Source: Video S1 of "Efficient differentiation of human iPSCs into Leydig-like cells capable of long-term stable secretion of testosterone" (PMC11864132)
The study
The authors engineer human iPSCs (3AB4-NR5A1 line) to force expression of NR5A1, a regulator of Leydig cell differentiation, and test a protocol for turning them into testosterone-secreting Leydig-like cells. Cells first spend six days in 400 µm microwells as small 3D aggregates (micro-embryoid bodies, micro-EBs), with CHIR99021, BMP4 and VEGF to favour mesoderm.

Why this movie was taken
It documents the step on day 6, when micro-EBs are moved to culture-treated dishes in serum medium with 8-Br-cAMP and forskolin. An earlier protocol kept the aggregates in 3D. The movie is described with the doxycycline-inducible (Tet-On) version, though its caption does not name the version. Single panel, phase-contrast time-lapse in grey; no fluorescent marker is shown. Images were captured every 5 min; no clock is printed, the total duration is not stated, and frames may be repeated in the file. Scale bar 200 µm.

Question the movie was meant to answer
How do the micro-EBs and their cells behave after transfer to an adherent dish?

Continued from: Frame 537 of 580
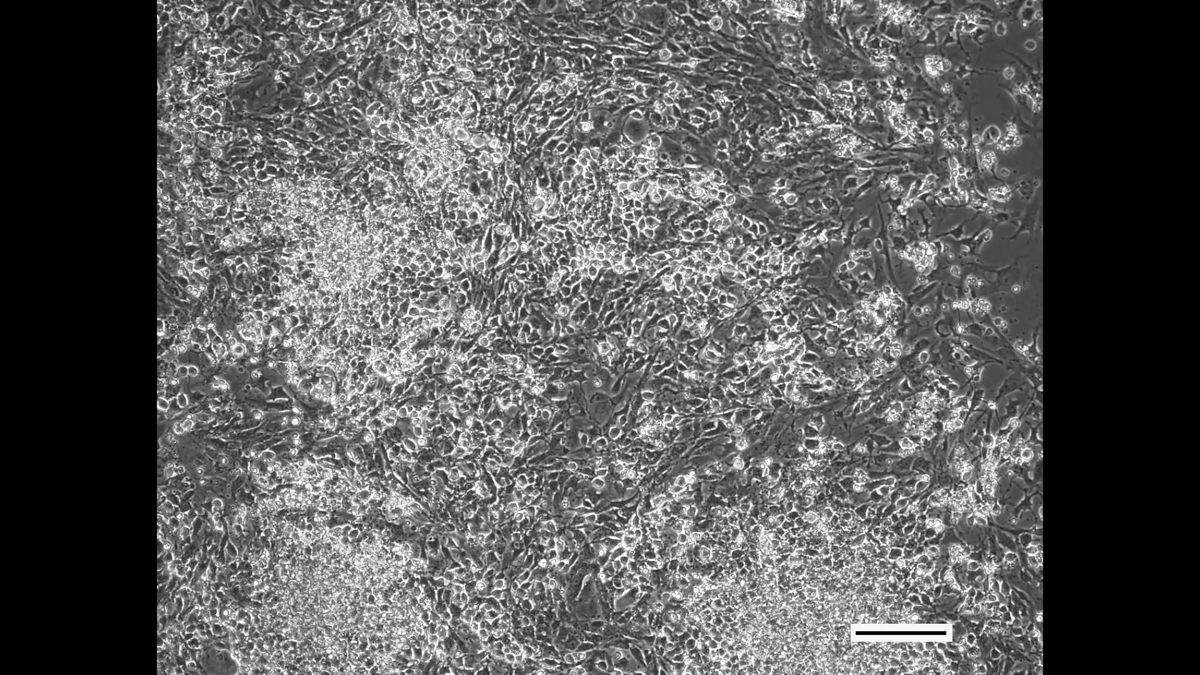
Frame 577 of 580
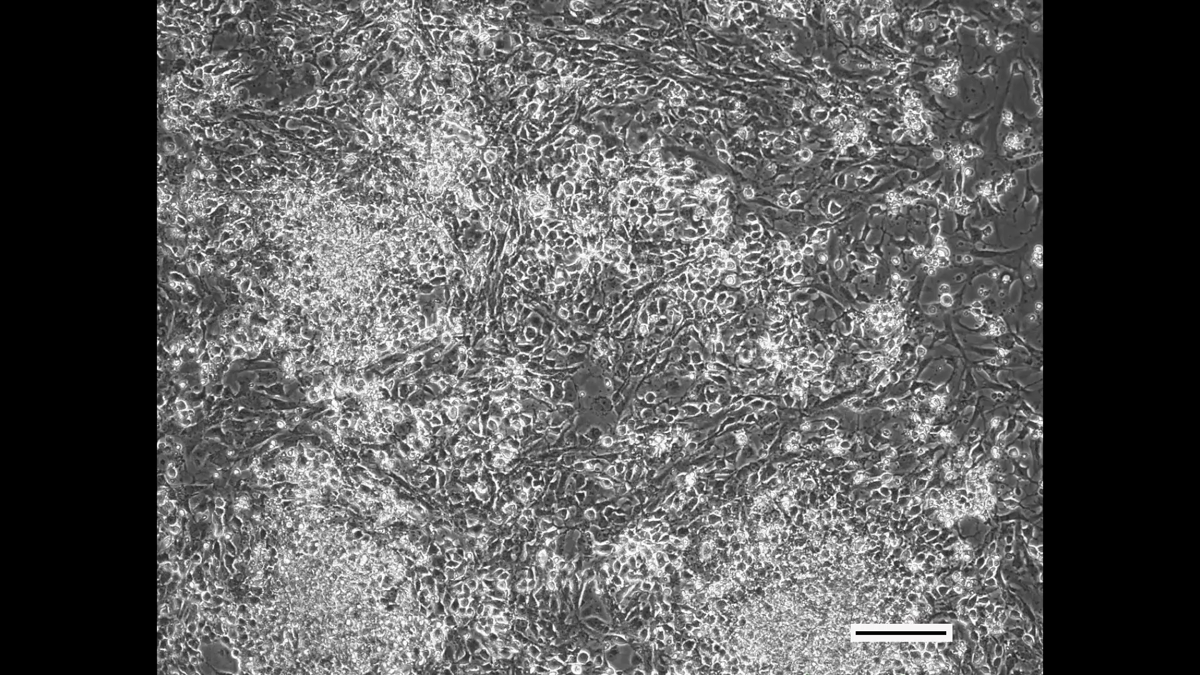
The cells have nearly finished turning separate 3D aggregates into a shared adherent layer. This is about 48 h after the start on the clock suggested by the divisions; a strict 5 min per recorded image would make it 12 h. At the right-hand front, they enter the remaining plastic as broad, thin sheets with smooth curved edges, then as spindle and branched cells whose processes meet among the clumps, leaving under 1% of the field bare. This repeats the earlier gap closure, so open substrate still drives spreading. The refractile clumps persist, supporting poor attachment or death. Division continues in the layer: as the interval begins, a rounded cell in the former left-hand gap has just become a pair.

Inside, spindle streams sharpen between the upper micro-EB and the cobblestone patch and beneath that micro-EB, suggesting that cells still realign when crowded. A flat, pale area widens in the central layer, either very spread cells or a small opening made by tension.

The lower-left cap's border with its main mass blurs as cells fill between them, so that separation was not permanent. Dense micro-EB remnants remain: adhesion has largely won, but cohesion is not abolished. Leydig identity still needs steroidogenic markers and testosterone measurements.

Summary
Two adhesions compete in these micro-EBs: cells hold one another in a ball, while serum proteins on the dish let them grip the plastic. The file holds 145 recorded images, each shown four times. At a strict 5 min per image they span 12 h, but cells round up and split within one or two images. Since mitosis takes about 50 min in HeLa cells (PMC3180452), images about 20 min apart, and so about 48 h in all, fit better; times below use that inferred clock. At the start (frame 1) cohesion dominates; aggregates are compact, with many round cells between them. By about 6 h (frame 73) the thinner micro-EBs flatten into mounds with skirts of elongated cells. By about 12 h (frame 141) the thick, dark-cored ones have slumped into wide granular masses and neighbouring outgrowths have merged. Branched and spindle cells then bridge the gaps, leaving a nearly continuous layer by about 27 h (frame 321), with open plastic mainly at the right. The layer fills in while its free edge advances unevenly, with flat cells fanning forward by about 39 h (frame 465). By about 48 h (frame 577) under 1% of the field is bare, and cobblestone patches lie beside spindle streams. Early spread is mainly redistribution from 3D to 2D; divisions are visible from about 19 h and add cells later. Dense remnants persist.

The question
After transfer, the micro-EBs attach, flatten and disperse. Their cells migrate outward, and separate aggregates merge into one uneven adherent layer. The movie answers this clearly for this field: compare frames 1, 73 and 141 for attachment and collapse, 321 for merging, and 577 for near-confluence. Dispersal is incomplete, because thick remnants remain at the lower micro-EBs. The answer is only partial for individual cells: at least seven divide recognisably, for example around frames 226–238, 330–346 and 450–462, but crowding prevents counting the rate, and deaths cannot be identified. It does not show whether cells become Leydig-like, whether NR5A1 is induced, or whether 2D is better than 3D, since there is no marker, hormone measurement or 3D control.

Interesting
1. Dark-cored micro-EBs spread later than pale ones of similar width, and some keep dense centres to the end, so thickness or compactness seems to matter more than width. Deep cells may be more cohesive or differently exposed to oxygen and cAMP drugs, so differentiation could be uneven. The delay is clear; the cause is a guess. Test aggregates matched for size and compactness, with cadherin or contractility inhibitors, and stain for NR5A1 and steroidogenic enzymes by position.

2. Cobblestone, spindle, flat and branched cells share one medium. Local density probably sets much of this, but mixed cell types or cAMP-driven branching (known in prostate cancer cells, PMC3510439) are possible. The forms are clear; their meaning is uncertain. Plate dissociated cells at set densities with and without cAMP drugs, and use single-cell RNA sequencing.

3. Many single cells stay round and refractile, while some cells and clumps anchor late and attached cells divide. Transfer may select for adherent, dividing survivors, biasing the final population. I am moderately confident that a poorly attached fraction exists, but not that it is dying. Test with live death and caspase dyes and a proliferation label, then collect and replate the floating cells.

